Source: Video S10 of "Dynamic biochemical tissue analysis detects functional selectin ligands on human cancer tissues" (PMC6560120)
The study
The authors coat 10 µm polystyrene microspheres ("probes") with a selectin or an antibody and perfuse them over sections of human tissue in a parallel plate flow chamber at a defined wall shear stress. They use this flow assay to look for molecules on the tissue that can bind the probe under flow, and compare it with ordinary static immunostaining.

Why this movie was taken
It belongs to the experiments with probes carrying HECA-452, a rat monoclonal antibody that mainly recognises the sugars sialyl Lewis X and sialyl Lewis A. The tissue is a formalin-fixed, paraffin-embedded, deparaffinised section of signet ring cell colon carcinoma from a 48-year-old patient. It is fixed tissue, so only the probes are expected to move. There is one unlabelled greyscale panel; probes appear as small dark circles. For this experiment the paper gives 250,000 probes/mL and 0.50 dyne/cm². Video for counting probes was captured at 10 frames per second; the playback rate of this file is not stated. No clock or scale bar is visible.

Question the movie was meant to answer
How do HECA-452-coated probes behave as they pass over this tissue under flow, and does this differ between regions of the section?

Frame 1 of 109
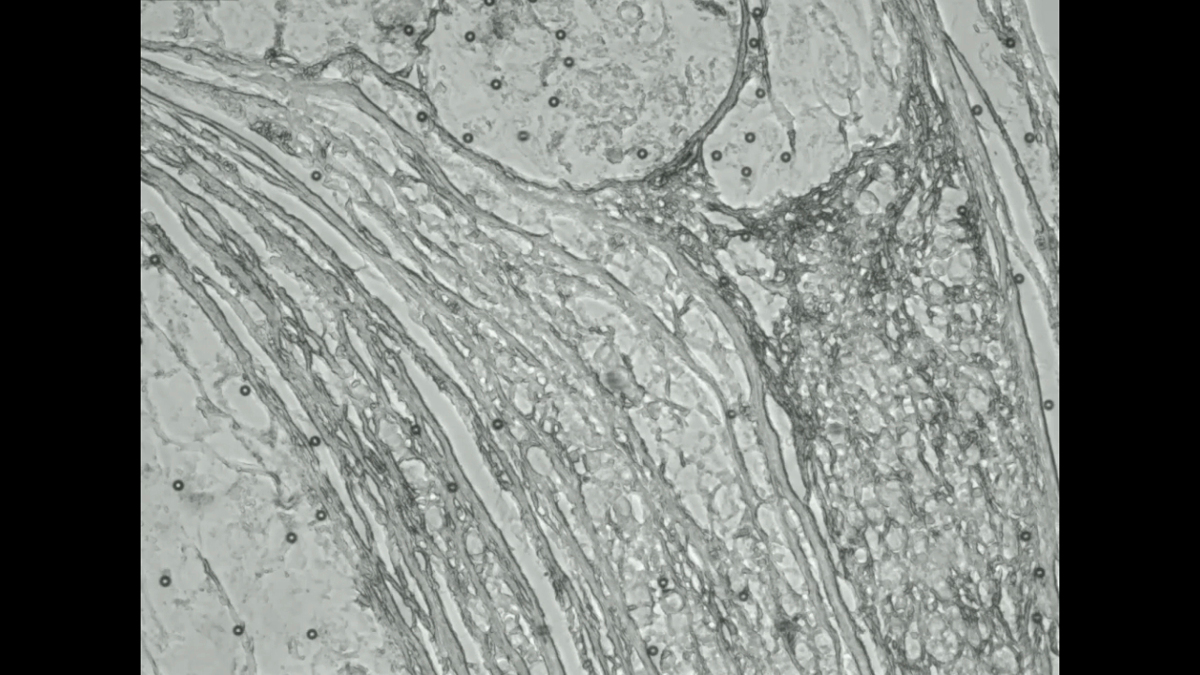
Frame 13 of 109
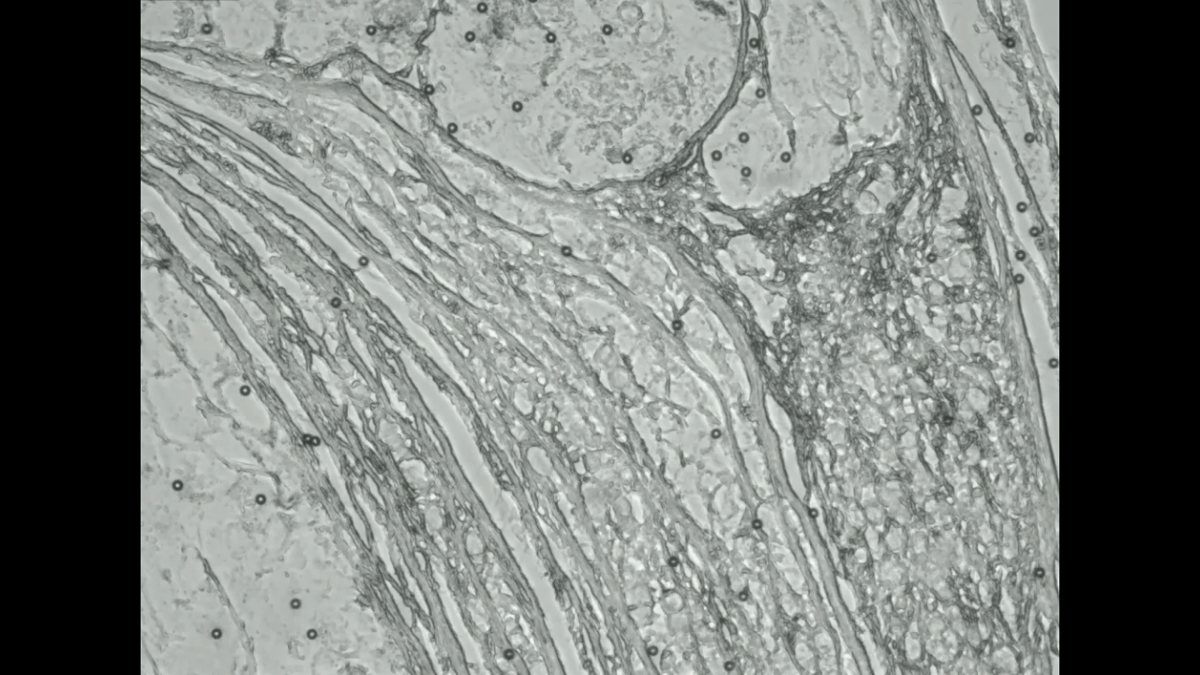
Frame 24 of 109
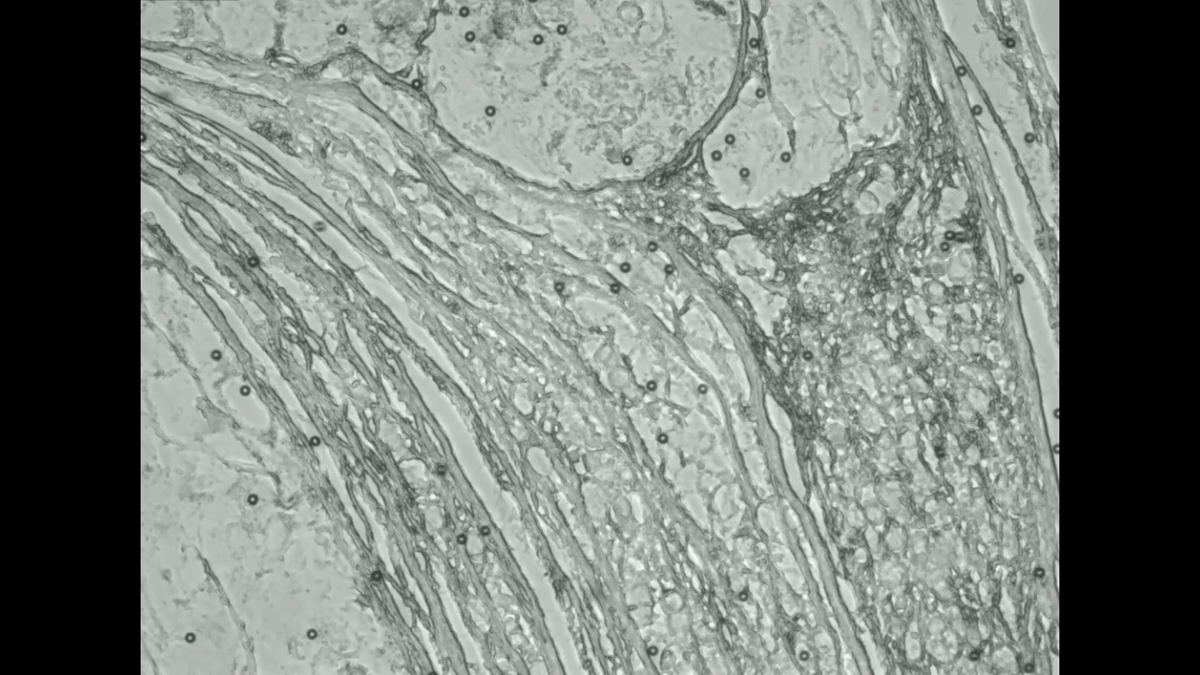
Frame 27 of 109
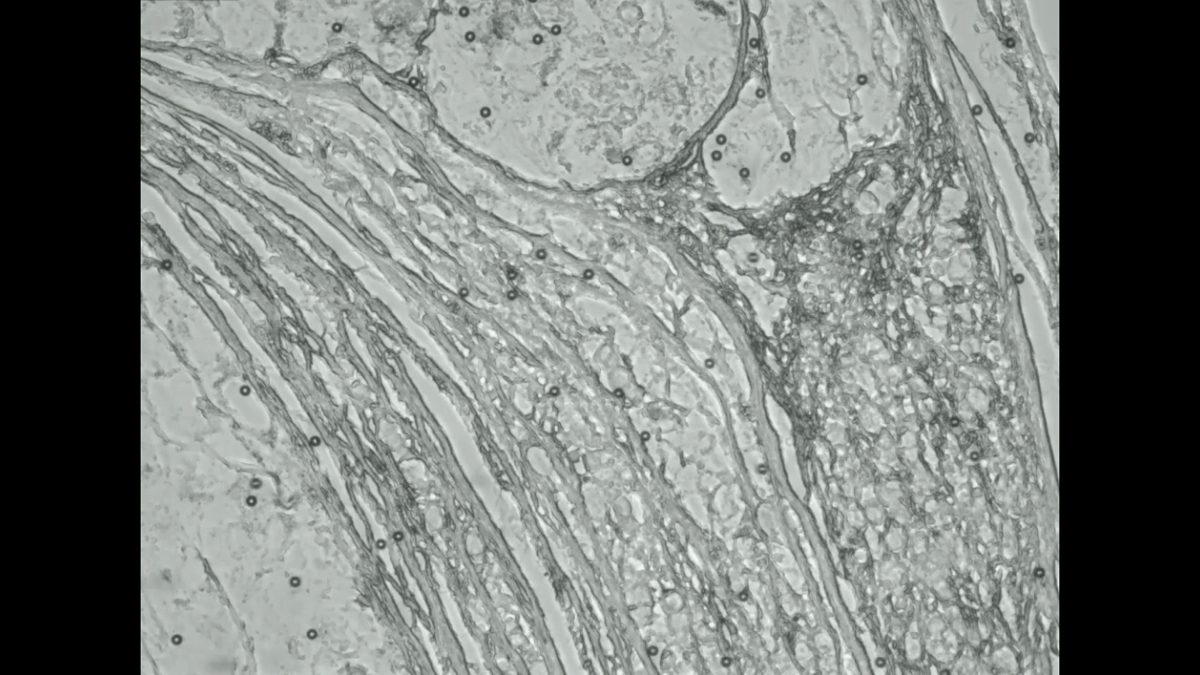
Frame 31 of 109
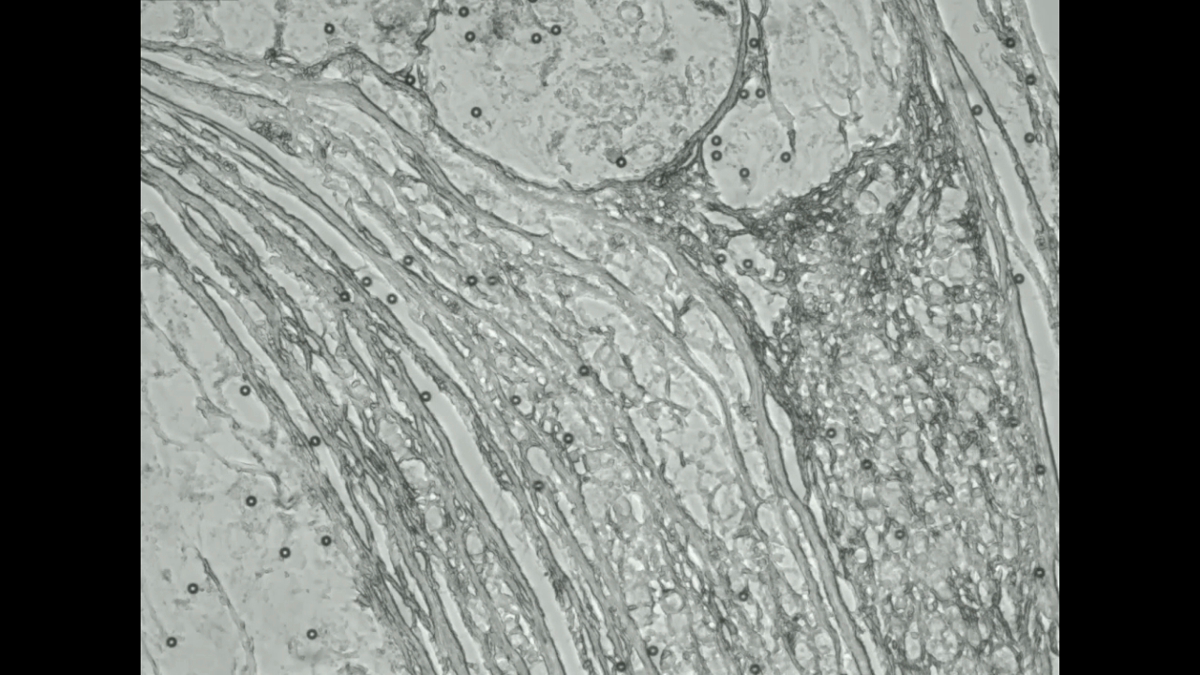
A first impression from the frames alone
Two probes creep the same lane many frames apart, both slowing beside one clump and both releasing at one fleck. One probe creeps from frame 1, waits beside the clump for about fifteen frames (13-28), steps on and releases near frame 68. A second sits still upstream from about frame 43 to 62, then follows nearly the same lane. It slows beside the same clump around frames 78-82, bends slightly around it and releases near frame 103, close to where the first let go. The notes matched only the release point. A shared lane, slow point and exit suggest that fixed tissue structure sets the sequence of stops. The clump could hold probes by sugar bonds or act as an obstacle, and the bend favours some role for relief.

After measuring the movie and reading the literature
Two rolling beads let go at one spot
Two antibody-coated beads (2 of 2 that rolled along this lane) crossed fixed cancer tissue about 35 frames apart and let go at the same spot to within a pixel, but they did not share the stop at the clump, and the one P-selectin bead that took the same final lane in another movie did not let go there.

The movie shows antibody-coated beads carried over fixed colon cancer tissue. A few are caught and roll slowly. Did two of them, many frames apart, obey one sequence of stops in a mucin-like compartment?

Not as a sequence. Bead A was held beside the dark clump (frames 11-29, again 31-41). Bead B passed it with little delay: 5.3 frames against A's 18.6 in the same 6-px step, and B was slower elsewhere. Without the common release, their speed-position profiles do not match at 2-4 px (r 0.09-0.16) and are marginal at 6 px (r 0.38, p 0.04). The clump acted on one bead of two.

The release point is shared. Both beads seen rolling in this lane (2 of 2) let go with last slow positions 0.3 px apart, at frames 67-68 and 103-104, and their paths differ by only 0.5 px over the last 20 px. That is under a micrometre.

Is this special to the pair? I counted every case in which a second slow bead reached another bead's release point. In this movie 2 of 4 distinct pairs co-released within 2.5 px. In ordered counts within 5 px, the HECA-452 movie gave 4 of 6 (0.29 expected), P-selectin movie S4 10 of 39 (2.29), and S5 before EDTA 2 of 7 (0.21). The expectation assumes a uniform release rate, each pair is counted twice, and S4/S5 events were not checked singly by eye, so the excess is a guide. It supports fixed release sites over chance.

What fixes the site is untested. S6, which behaves as the IgG control, has no slow rolling at all in this field, so binding is needed. One P-selectin bead in S4 (1 of 1) took the same final lane within 0.8 px and was still rolling slowly on the fleck when the movie ended, so the fleck does not eject every bead. This fits HECA-452-binding sites thinning out there, but P-selectin may simply hold harder. Against that reading, beads of both coatings follow the same last 20 px, which surface relief would also give, and the P-selectin bead's stops and whole path do not match A or B. Staining or height mapping of this section and more passes are needed.

The source paper reports regional differences between coatings but no repeated path or release point (text, Figs 2-4, supplement). The nearest paper I opened maps rolling speed of L-selectin beads in the same assay (PMC5345883). What remains new is small: two HECA-452 beads releasing at one point to about a pixel.

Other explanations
1. Clump as obstacle for both probes: about 0.1. Against: only A was held (1 of 2); A overlaps its edge. For: B rounds its lower side.
2. Clump as sugar patch for both: about 0.1. Against: B's slowest place is its landing site 20 px upstream.
3. Relief at the fleck ejects probes: about 0.25. For: shared fine path under both coatings. Against: the S4 P-selectin probe was not ejected (1 of 1), and freed A and B then move over it in focus.
4. Chance: about 0.15. A pre-named pair has 2.4% at 2.5 px, but this one was picked afterwards. Co-release recurs at other sites.
5. Tracking or compression artefact: under 0.02. Frame-difference peaks every 10 frames are far smaller than release steps of 12 then 26 px, and the release is visible by eye.
6. Flow pulse: under 0.05. Other slow probes rolled on through both release times.

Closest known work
PMC5345883 (passages opened), the nearest: the same assay with L-selectin beads on colon cancer tissue, with overlaid tracks and contour maps of rolling velocity showing local ligand activity. Same: position-dependent rolling set by fixed tissue. Left as new: HECA-452 beads, and two successive beads releasing at one point to about a pixel.
PMC3110418 (opened): cells rolling on printed P-selectin stripes follow edges and detach, so ligand layout steers path. Differs: printed pattern, cells.
PMC6560120 (source, opened): regional difference between coatings, no single-site analysis.
PMC2787012 (not opened; abstract): simulated microsphere motion with selectins.
Searches 28, 30, 31, 35, 36 returned no paper on successive beads releasing at one tissue spot.

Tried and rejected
First tracking template came from one patch, rebuilt from 1,757. A script failed on syntax, rerun. Dwell correlation including the release looked strong (0.75 at 6 px) but fell to 0.38 without it. Two S10 pairs had higher dwell correlations than this one (0.70 and 0.87, against 0.28 for A-B at 3 px); all same-lane pairs averaged 0.24 against -0.08 for cross-lane, p=0.026, but pairs share probes, so only a lead. Path shapes: A-B 0.84, A-P 0.55, B-P 0.38 after removing the trend, null 95th percentile about 0.7, so the P-selectin probe's whole path is not unusually similar, only its last 20 px are close. P-selectin dwell did not match A or B (r 0.16, 0.05). The linker is poor for fast IgG probes (steps about 47 px), but slow runs would be linked; none found. S4 and S5 releases in a check were counted automatically and not each checked by eye.

